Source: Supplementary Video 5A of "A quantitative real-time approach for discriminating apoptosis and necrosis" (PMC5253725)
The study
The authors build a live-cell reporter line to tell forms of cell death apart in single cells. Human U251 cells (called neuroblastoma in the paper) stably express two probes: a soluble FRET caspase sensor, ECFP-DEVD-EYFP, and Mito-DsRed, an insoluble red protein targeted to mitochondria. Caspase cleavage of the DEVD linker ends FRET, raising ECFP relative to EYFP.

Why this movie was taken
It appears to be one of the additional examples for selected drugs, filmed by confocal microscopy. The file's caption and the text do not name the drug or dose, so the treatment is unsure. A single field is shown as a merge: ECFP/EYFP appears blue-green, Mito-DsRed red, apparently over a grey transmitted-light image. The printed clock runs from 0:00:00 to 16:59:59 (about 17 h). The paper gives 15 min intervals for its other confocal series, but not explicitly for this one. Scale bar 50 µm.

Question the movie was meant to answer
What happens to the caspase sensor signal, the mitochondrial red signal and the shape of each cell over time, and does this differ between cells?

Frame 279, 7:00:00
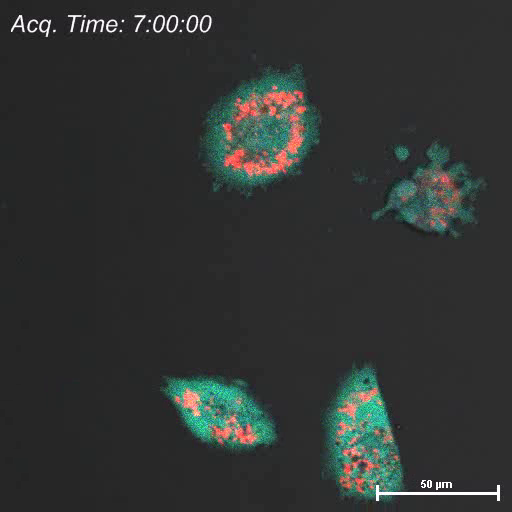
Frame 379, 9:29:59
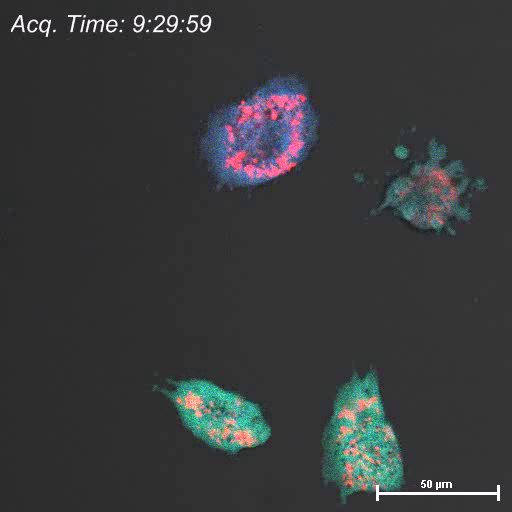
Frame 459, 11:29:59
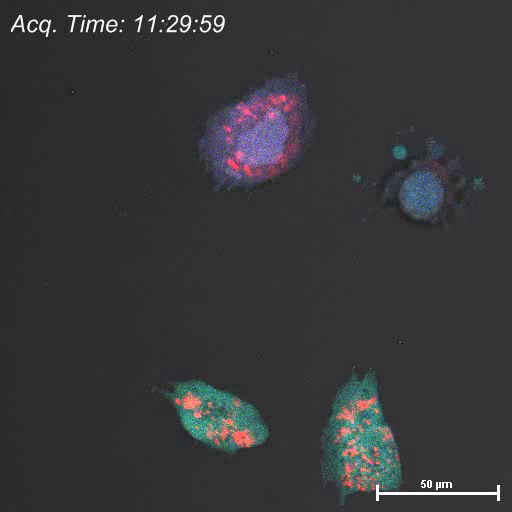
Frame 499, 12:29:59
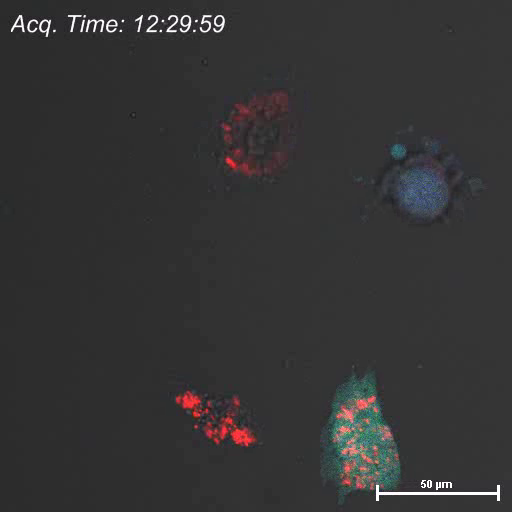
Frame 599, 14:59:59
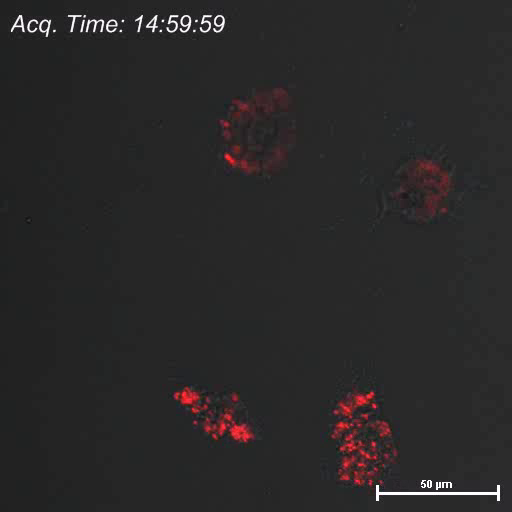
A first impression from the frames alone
Several peripheral fragments keep uncleaved-looking sensor after the cell body has shifted. Seen: the sphere, the small scrap beyond the process and at least one lobe tip on the opposite side keep nearly the original balance at 10:30-12:00, while the body is shifted and its cytoplasm then empties. This extends the earlier sphere note to several independent pieces. Inference: they probably sealed off before caspase activation, with little active enzyme, leaving sensor-bearing vesicles that outlive the cytoplasm's membrane. Such vesicles would carry pre-death contents and could make a pooled measurement look less apoptotic.

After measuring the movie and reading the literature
Shed cell fragments lag the caspase signal
In one valinomycin-treated dying cell, three small pieces at its edge kept nearly intact caspase sensor for about 1 to 2 hours after the body had changed, although the largest piece, a sphere, then began to change too.

No test of continuity exists here: no photobleaching, membrane dye, z-stack or caspase assay of single pieces. What follows is one cell with three pieces.

A dying cell often throws off pieces of itself, and a piece can share the parent's chemistry only while it is connected. Supplementary Figure S1 shows this field and names the drug, valinomycin.

The observation holds. The body's blue/green balance rises from 0.88 at 7 h to 1.07 at 9.5 h, 1.43 at 10.5 h and 1.66 at 12 h. All 3 detached pieces lag; 2 of 3, the right piece (0.82-0.92) and left scrap (0.87-1.00), stay near the drift of an unshifted neighbour (0.78 to 0.88) to 12 h. Attached lobes shift: the top lobe reaches 1.87 by 11.5 h. In Video 1A one attached knob turned blue with its body. The still figure, independent of the video codec, shows the right piece green beside a shifted nucleus and top lobe.

Several measurements limit this. The right-piece window read 0.98-1.05 before it detached, so its error is about 0.1. At 12.5 h, in fading signal, all three pieces read about 1.2. Video 5B could not be inverted reliably for the small pieces.

The interpretation needs two corrections. First, the sphere is delayed, not exempt: 0.87 at 10.5 h, then 0.96, 1.04, 1.10 and 1.20 by 12.5 h, beginning about when the body's cytoplasm empties. Perhaps a third of its sensor had converted, by a two-state estimate; quenching of EYFP by pH or chloride is not excluded. Second, separation before onset is seen for 2 of 3 pieces, sphere and scrap, apart by about 7 h. The right piece's bridge faded between 9.5 and 10.5 h, while the body was already shifting.

The simplest account is isolation: a soluble sensor reads one connected cytoplasm, and pinching off ends that. The gaps are seen in one confocal plane; sealing, and why cleavage was low, are inferred.

There is no certain repeat in the 3 other fields viewed. The CCCP movie has one green vesicle near a converted cell, parent unknown, while other blebs there turned blue with their bodies.

The paper prints the pieces in S1 and I found no comment on them. The nearest paper opened reports caspase activity in large apoptotic vesicles in bulk; the single-piece timing is what remains, after limited searching. The suggestion that such pieces mislead pooled assays is untested and looks weak.

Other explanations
1. Narrow-neck lag without sealing: about 0.2, highest for the right piece. For: its neck is visible to 10 h; attached lobes lag the body too. Against: a dark gap round the sphere from 7 h, and it does not drain with the body.
2. Codec or display artefact: about 0.07. For: chroma blocks visible, two pieces only 36-165 px, about 0.1 systematic error. Against: the still TIFF shows the same colours for the right piece; the sphere is bright.
3. Debris from another cell or autofluorescence: about 0.05. Scrap lies where a process retracted and the right piece was continuous with a lobe. Sphere's pinch-off is not resolved at 30 min. All fade by about 13 h, against permanent autofluorescence.
4. Late sphere shift is EYFP quenching (pH, chloride) or leakage: open, and compatible with isolation. The lower-right cell dimmed before rupture while staying at 0.83-0.88, so dimming alone does not raise the ratio in that one cell.

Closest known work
PMC12841904 (opened in passages) is the nearest paper opened: large vesicles from staurosporine-treated monocytic cells; the larger pellet carries caspase-3/7 activity, the smaller pellet shows none detected. Same: vesicles from dying cells differ in caspase content. Differs: bulk assay. Left as new: timing in single pieces of one cell, with separation and sensor state seen together.
Not opened, search abstracts only: PMC4883394 and PMC3121597 (anchored caspase sensors, local activation in neurites), PMC3103529 (caspase FRET screening), PMC10753850 and PMC4484459 (bleb shedding as large vesicles), PMC6733836 (U251 blebs under silver ions). Reading PMC4883394 was attempted but the call budget had ended.

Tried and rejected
Colour inversion of Video 5B: too noisy for dim pieces; used only by eye. Count of small low-ratio objects in the CCCP movie (12 at frame 199, 21 at 502, 2 at 1402): parents cannot be assigned, and the fall at late times gives no support to long-lived unconverted pieces. First step timing of 19.41 frames blurred late steps and was replaced. Claimed effect on pooled measurements: untested; pieces are tiny beside a cell and the high-throughput platform segments by mitochondrial red, which would tend to exclude them.

